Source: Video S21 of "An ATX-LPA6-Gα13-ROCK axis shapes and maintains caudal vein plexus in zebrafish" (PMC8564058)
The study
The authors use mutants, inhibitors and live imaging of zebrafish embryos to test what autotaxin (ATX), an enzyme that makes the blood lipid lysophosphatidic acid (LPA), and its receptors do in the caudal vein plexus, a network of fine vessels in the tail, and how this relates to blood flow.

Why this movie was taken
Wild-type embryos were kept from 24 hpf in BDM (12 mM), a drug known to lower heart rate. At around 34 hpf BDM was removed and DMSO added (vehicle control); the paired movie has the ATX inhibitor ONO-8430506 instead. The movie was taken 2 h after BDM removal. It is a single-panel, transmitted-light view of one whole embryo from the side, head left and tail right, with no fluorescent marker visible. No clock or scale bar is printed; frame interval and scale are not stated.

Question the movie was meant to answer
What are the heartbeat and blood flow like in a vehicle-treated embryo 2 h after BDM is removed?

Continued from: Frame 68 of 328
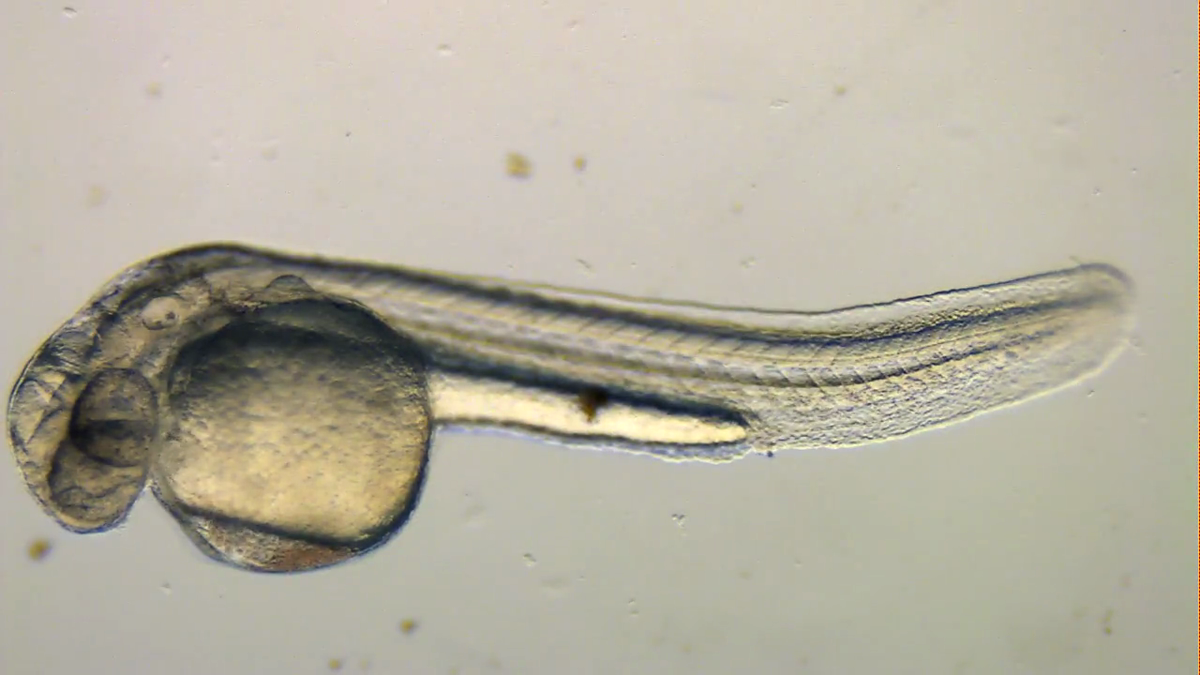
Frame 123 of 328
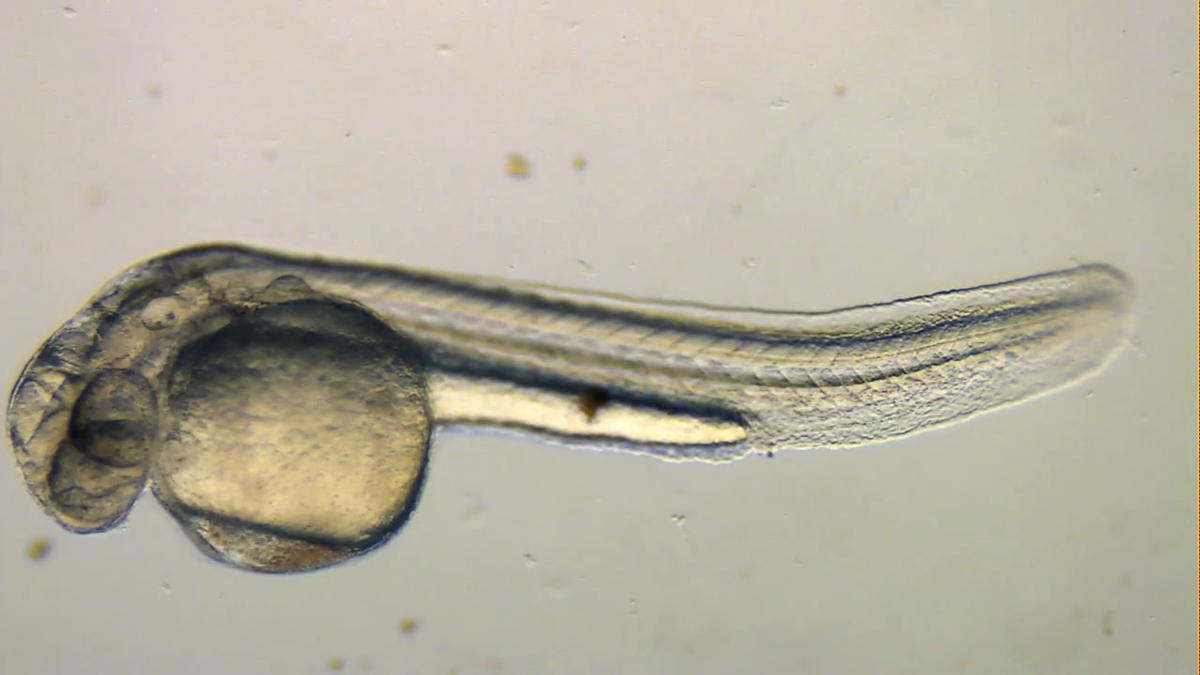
The heart is still beating steadily across many cycles, and its wall shows a repeatable order of states. From a soft profile at the front of the yolk it forms a crisp dome, softens, becomes a rounded, slightly darker disc under a flattened arc, and fades again, taking about 14 frames. The previous stretch ran in the same order, so the two distinct sharp phases are parts of one beat.

Such regularity suggests that pacemaker cells are firing at a stable pace and that each action potential is followed by calcium release and actomyosin shortening. The darker disc may be the atrium filled with red cells, and the compact dome its emptied state, but the view cannot name the chamber. Beats per minute still need the frame interval.

Blood passes through the caudal vein plexus. Around frames 94 to 103 a dark group, probably red cells, appears close beneath the notochord in the distal tail, then more ventrally, and runs headward about 3% of the body length in four frames before pausing. This fits cells crossing from aorta to plexus and returning toward the heart in pulses. The ventral red-cell pool is largely unchanged and the pericardium is not swollen.

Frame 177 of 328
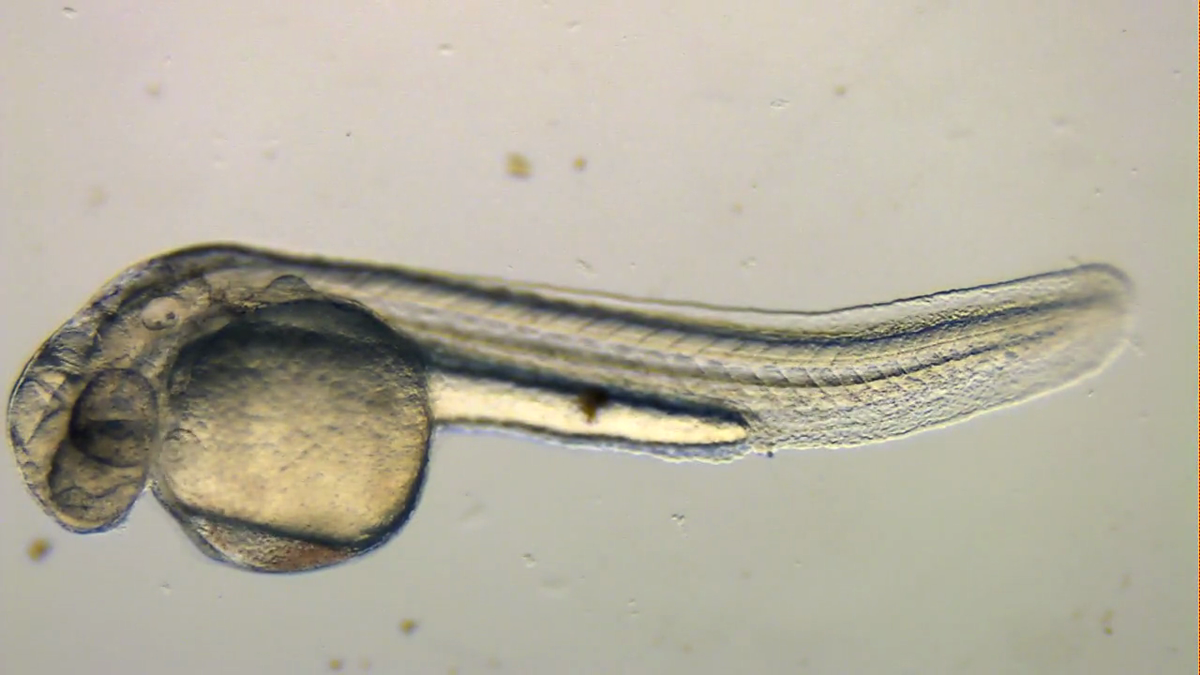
The heart is keeping the same rhythm well into the movie: one beat still spans about 14 frames, so the pacemaker shows no obvious slowing. The outline rises as a crisp dome, broadens over several frames into a slightly darker, more ventral disc, then loses that disc within about two frames and returns as a small, sharp arc.

Gradual broadening followed by quick loss suggests slower filling, then faster emptying as calcium-triggered actomyosin shortens the wall. The darker interior probably reflects red cells in the atrium, though overlapping ventricle or thicker wall could look similar. At a guessed 30 frames per second in real time, this is near 130 beats per minute, close to the roughly 125 measured in untreated embryos at 52 hpf (PMC2664803) and above the 112 measured at 30 hpf (PMC6026200); at 15 it would be half that.

Dark bodies, probably red cells, again move headward in the distal caudal vein plexus during this part of the movie, so flow there continues, though sparsely. The red-cell pool persists and the pericardium is not swollen. Sustained contractility after BDM washout is well supported.

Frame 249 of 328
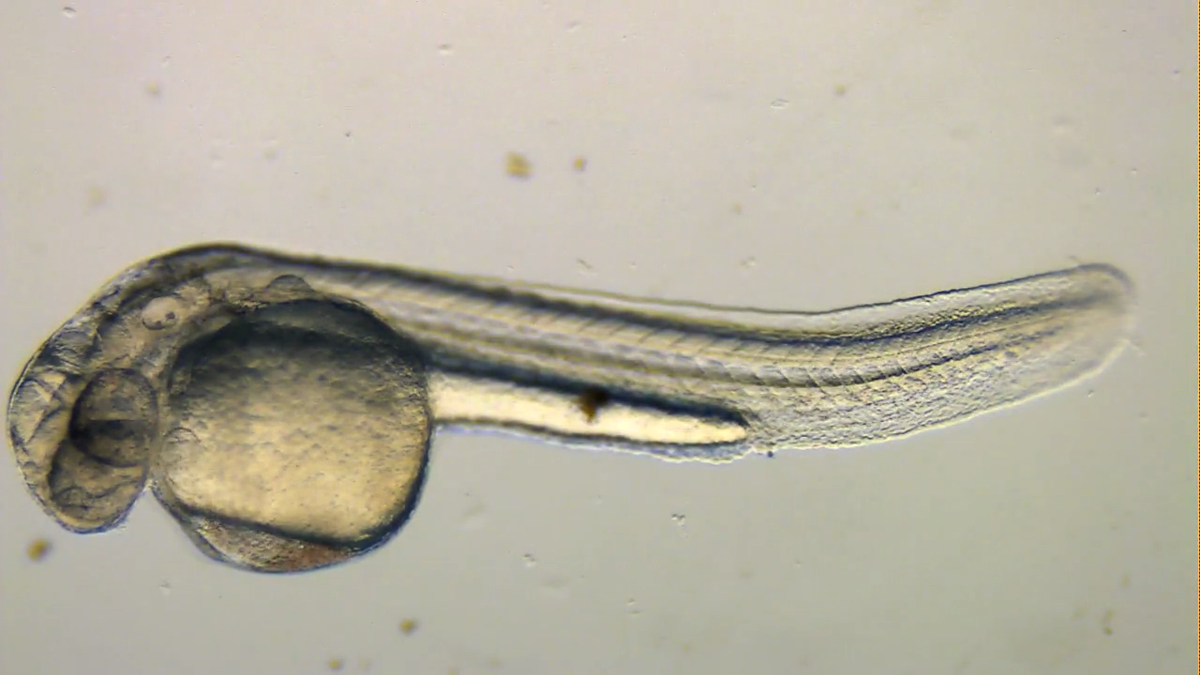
The heart is still cycling late in the movie, with no sign that contraction is fading. Over the latest 14 frames or so, the chamber at the front of the yolk goes from a compact dome to a soft swelling, fills out into a broad disc under a flattened arc, then collapses within about two frames to a dome with a small ring-like outline beneath it. Cardiomyocytes are therefore probably still coupling each action potential to calcium release and actomyosin shortening. The wall sharpens more than once, but the full shape sequence occurs only once, so this is one beat.

The trunk muscle stays still throughout. That need not mean lingering BDM, since spontaneous coiling has normally declined by this age and anaesthetic may have been used.

The red-cell pool is largely unchanged. In the caudal vein plexus a few dark bodies, probably red cells, keep moving headward with pauses between, so pumping still produces venous return from the tail.

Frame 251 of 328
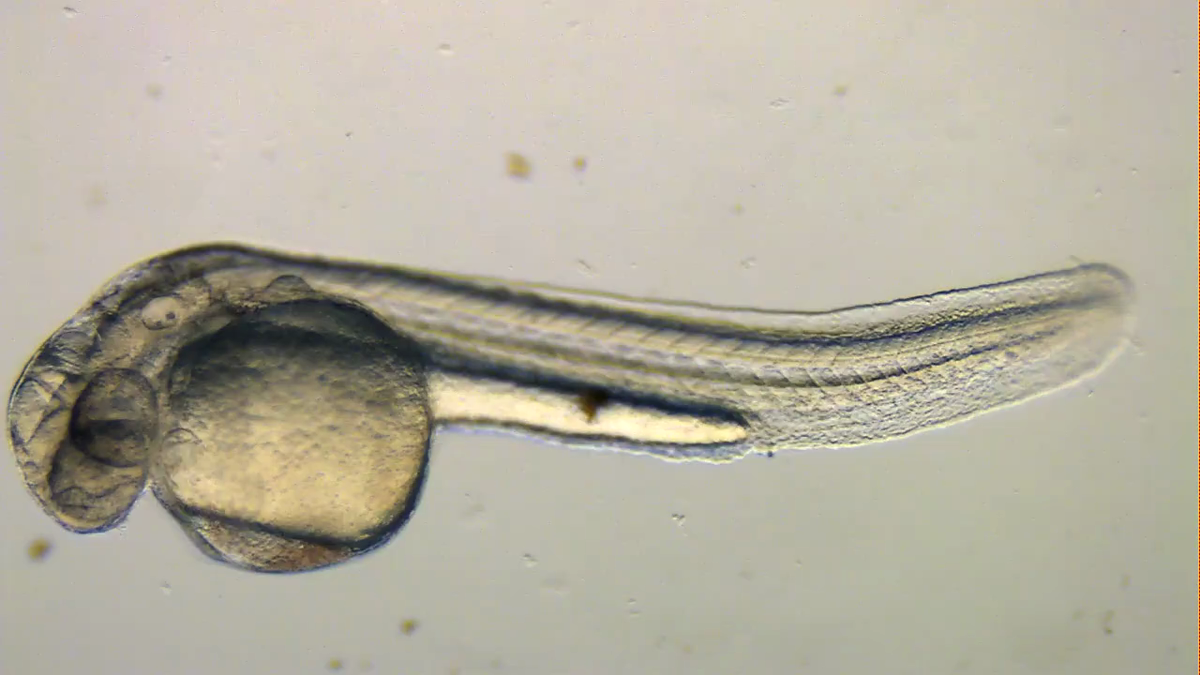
The heart is in a brief slow phase: its wall keeps nearly the same domed outline at the front of the yolk across these two frames, while the area beneath it becomes slightly greyer and fuller. The myocardium is probably at the end of its compact state, with calcium being cleared and the chamber just beginning to refill, although the outline alone cannot prove the phase. A short hold between quicker changes fits the pattern of earlier cycles and does not suggest that the beat has stopped.

The slight change in texture along the trunk and over the yolk also affects the background, so it is image compression and not red cells moving in the aorta or cardinal vein. The red-cell pool beneath the yolk keeps its extent and tint, and two frames are too few to follow the cells in the plexus.

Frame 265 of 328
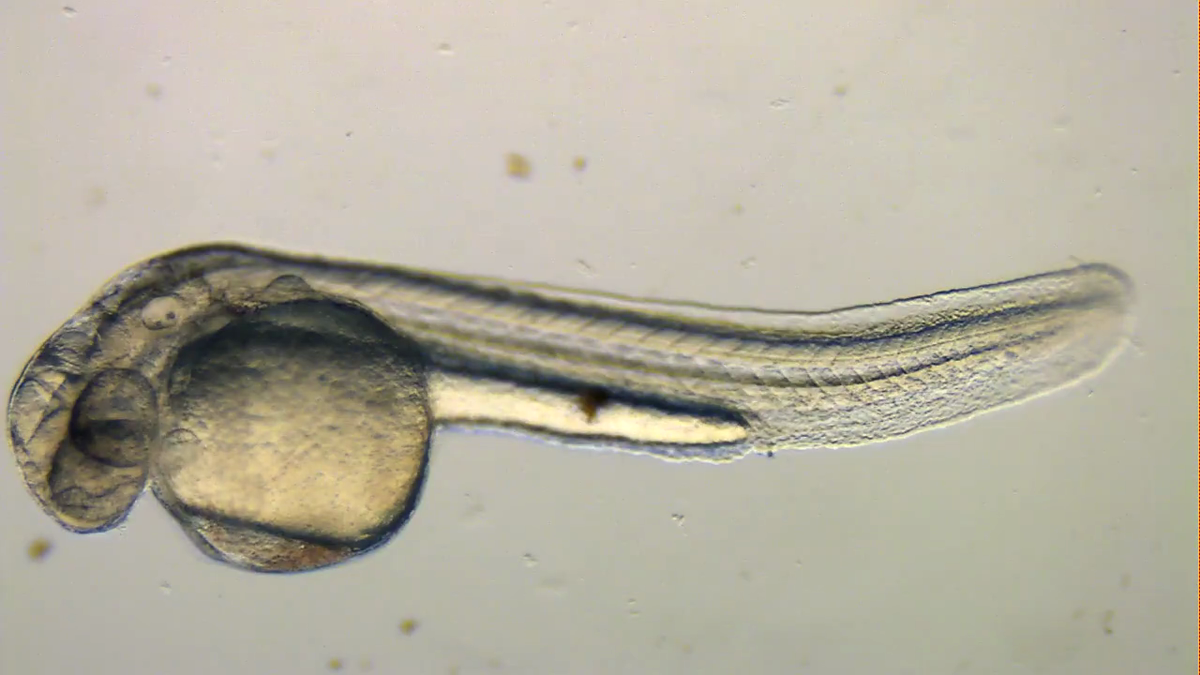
The heart has left the hold seen in the last note and come back almost to it, so that hold was a pause within the beat and not an arrest. From the domed outline, the wall at the front of the yolk softens into a rounded, darker disc, loses its clear edge, sharpens into a small arc above a ring-like outline, and ends as a dome again after 14 frames. The match is imperfect: the arc is now smoother and the area ventral to it greyer, so the muscle is probably slightly further into refilling than at the start.

This near-return is one beat, because the chamber fills and collapses only once in it; the sharp arc partway through is its compact phase. Cardiomyocytes are probably still shortening and relaxing with each calcium pulse.

The red-cell pool keeps its extent. Toward the end of the beat a dark streak, probably a few red cells, slides headward along the distal caudal vein plexus, so blood is still returning from the tail.

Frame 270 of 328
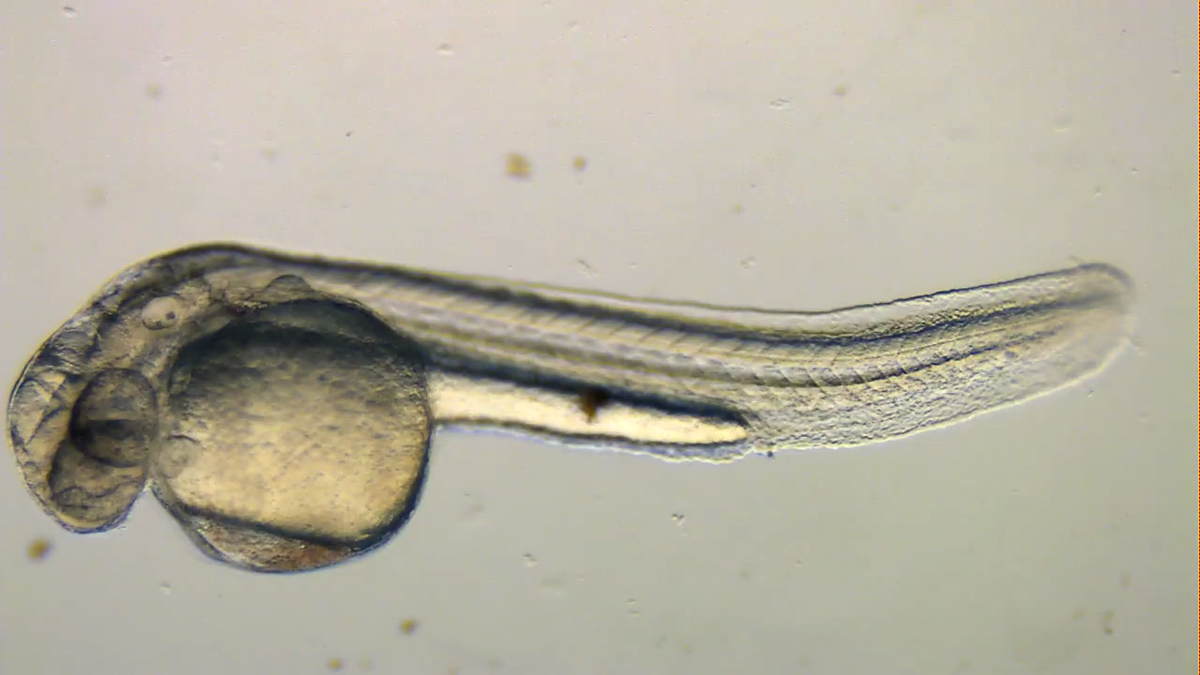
The heart moves from its domed phase into its disc phase, the same order as in earlier cycles, so the sequence of wall movements still repeats late in the movie. The dome at the front of the yolk loses definition within about two frames, then a rounded, greyer disc forms slightly more ventrally and lasts to the end of the interval, while the eye and yolk granules stay still. The disc is probably a chamber filling with blood, though a contracted, thicker wall could also darken it.

A short dark arc now sits just dorsal to the disc; it is probably the dome's own contour, flattened and carried ventrally as the chamber fills. It could also be a separate wall, perhaps ventricle beside atrium, moving in the same beat.

The red-cell pool keeps its extent. In the plexus, dark bodies behind the yolk extension creep headward by a short distance, consistent with slow venous return.

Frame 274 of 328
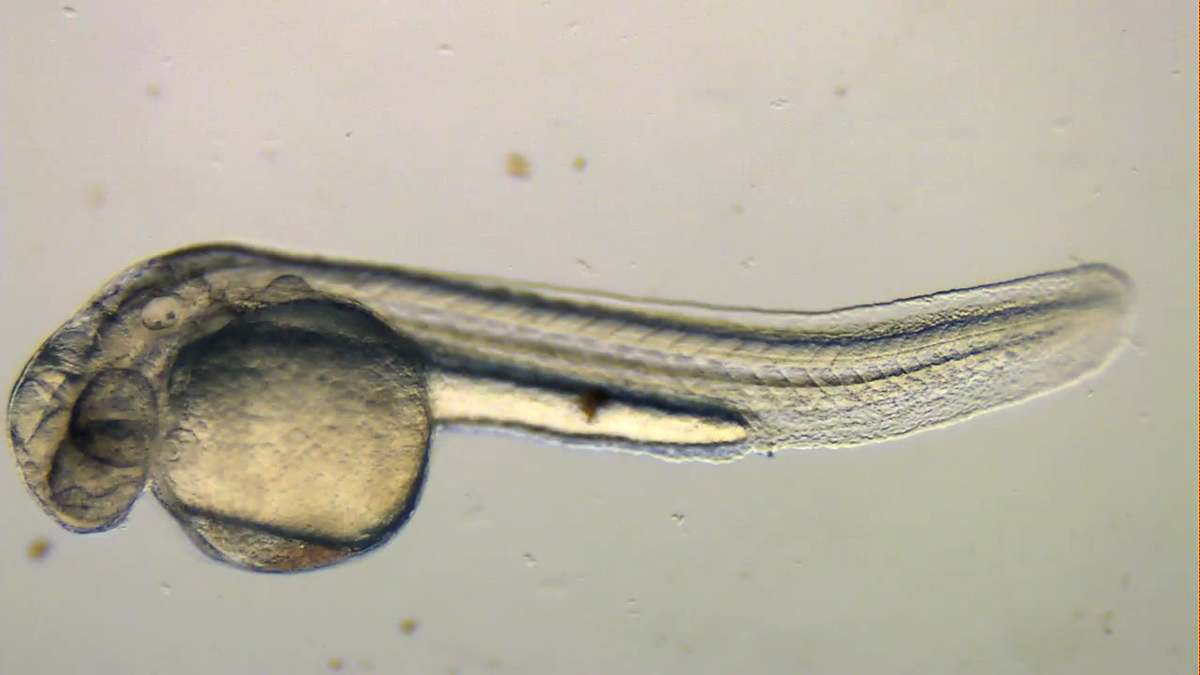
The heart chamber probably empties here: the broad, greyish disc at the front of the yolk loses its edge within one frame, then smaller curved contours emerge where it lay and sharpen over the next three, ending as a short dorsal arc above a small, ring-like outline. Quick loss followed by a compact, held shape fits cardiomyocytes shortening together as calcium lets myosin pull on actin, then staying briefly contracted. The eye and yolk stay still, so this is movement of the heart itself, though a tilt of the chamber through focus could also shrink its profile.

The smaller shape that follows weakens the last note's alternative that the disc was a contracted, thickened wall, and favours a filled chamber. The small ring may be the narrowed lumen seen partly end-on, or the junction between atrium and ventricle; its identity is a guess.

The ventral red-cell pool does not visibly change as the chamber narrows, and four frames are too few to tie a cell's movement in the tail to this contraction, so ejection is inferred from wall shape only.

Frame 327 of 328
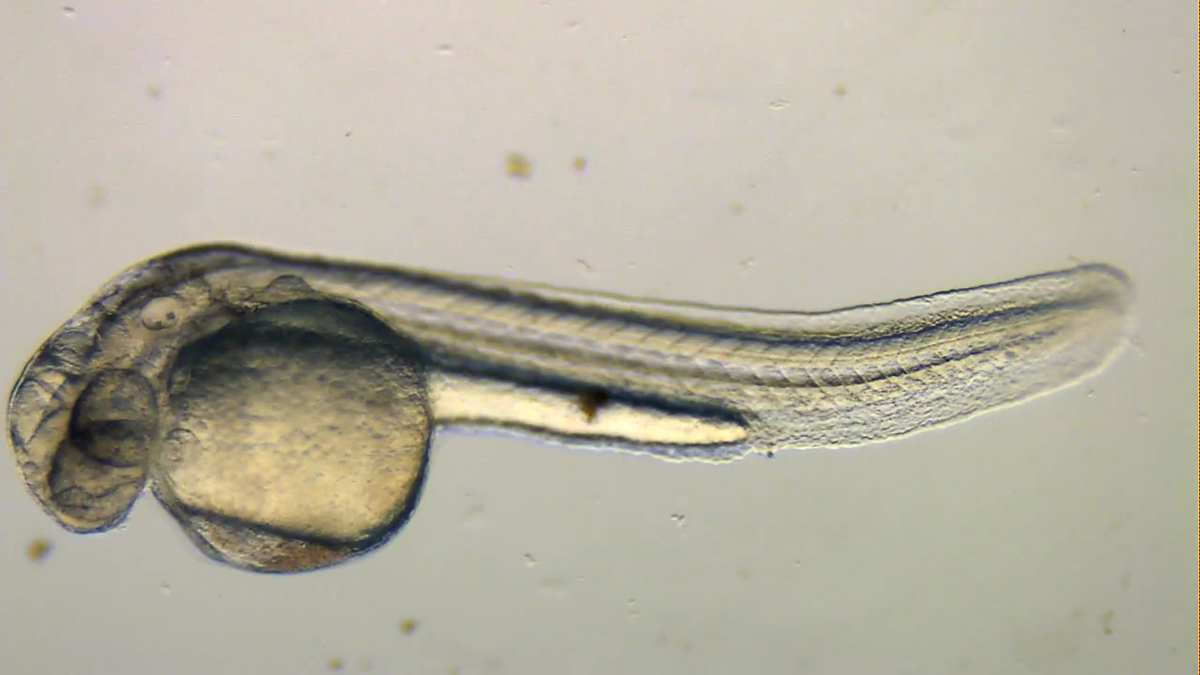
The heart is still beating as the movie ends, so contraction has recurred throughout the recording 2 h after BDM washout. From a faint profile, the wall at the front of the yolk sharpens into an arc with a small ring-like outline beneath it, widens into a rounded, darker disc, softens and ends as a compact dome. Cardiomyocytes are probably still shortening and relaxing with each calcium pulse, and the chamber refilling between.

The end state lies just beyond the faint state 14 frames earlier, as expected if one beat takes slightly less than 14 frames. The beat has kept this spacing from the first frames without a pause, but beats per minute still need the frame interval.

Red cells also keep passing through the tail: near the end a dark body moves headward along the caudal vein plexus by almost 4% of the body length in seven frames. The ventral red-cell pool persists and the pericardium is not obviously swollen. The vehicle-treated heart is thus contractile and drives at least sparse venous return, which fits reversible myosin inhibition.

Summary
The heart of this vehicle-treated wild-type embryo, about 36 hpf by the schedule, beats regularly from frame 1 to frame 327. In zebrafish, pacemaker cells trigger calcium release in cardiomyocytes, and myosin shortens the wall, driving blood through the aorta to the caudal vein plexus and back over the yolk. BDM inhibits myosin reversibly, so steady contraction 2 h after washout fits recovered actomyosin.

Each beat runs in one order: a compact dome at the front of the yolk (frames 15, 251 and 327), a slower swelling into a broad disc while the dome's contour is pushed flat and ventral (frames 11, 39 and 270), then a collapse within about two frames (frame 274). There are about 24 such beats, each near 13.6 frames. The swelling is probably filling and the collapse emptying, but the chamber cannot be named.

Sparse dark bodies, probably red cells, move headward through the caudal vein plexus throughout, in steps that follow the heartbeat. Meanwhile the larger red-cell pool under the yolk barely advances.

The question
The movie answers largely. Heartbeat is clear: the wall moves rhythmically throughout, without pauses, skipped beats or fading, and the spacing of beats is steady to within about a frame. The frame interval is not stated, so the rate is unknown; at 30 frames per second in real time it would be roughly 130 beats per minute, at 15 half that.

Blood flow is present but thin. In the plexus, single bodies or small groups run headward (around frames 26, 66, 100, 264 and 323), about 3% of the body length in four frames at the fastest, then pause. Their movement shares the period of the heart, so the pump drives them. No stream can be followed in the trunk's aorta or cardinal vein, where cells may be too few, too fast or hidden by muscle.

The paired movie, by file order the inhibitor-treated embryo, shows continuous tailward flow in the aorta and headward flow in the vein, with a beat near 18 frames. One embryo each and an unknown frame interval allow no conclusion about ATX. Without a recording before washout, the extent of recovery is also unmeasured. In another study 6 mM BDM from 24 hpf lowered the heart rate from about 112 to 76 beats per minute at 30 hpf and reduced plexus perfusion (PMC6026200).

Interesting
1. The dorsal contour of the heart moves ventrally as the disc beneath it enlarges, then springs back. This could mean a filling chamber, or a heart that swings as its neighbour contracts, or atrium and ventricle beating in turn. I am confident of the motion, but not of its cause. High-speed imaging of a myocardial reporter such as myl7:GFP would separate the chambers.

2. Many red cells lie under the ventral yolk while few circulate. The pool rocks very slightly with each beat, and its front creeps toward the heart, far more slowly than cells move in the tail. It may be blood left from BDM that the heart has not yet cleared, though the rocking alone cannot show how much leaves. Tracking gata1:DsRed cells there and in the plexus, with never-treated siblings, would test this.

3. Red cells cross the plexus in pulses with pauses between. If flow shapes the plexus, its vessels here feel intermittent force from few cells, although plasma flow is invisible in this view. Confidence in direction is high, in volume low. Injected fluorescent beads would show plasma flow and shear.

4. The pericardium is not obviously swollen after about ten hours in BDM. Poor cardiac function often causes oedema in zebrafish, so the slowed heart may have kept enough output, or swelling may come later. Confidence is low from one side view. Measuring pericardial area and output during BDM and for a day after washout would help.

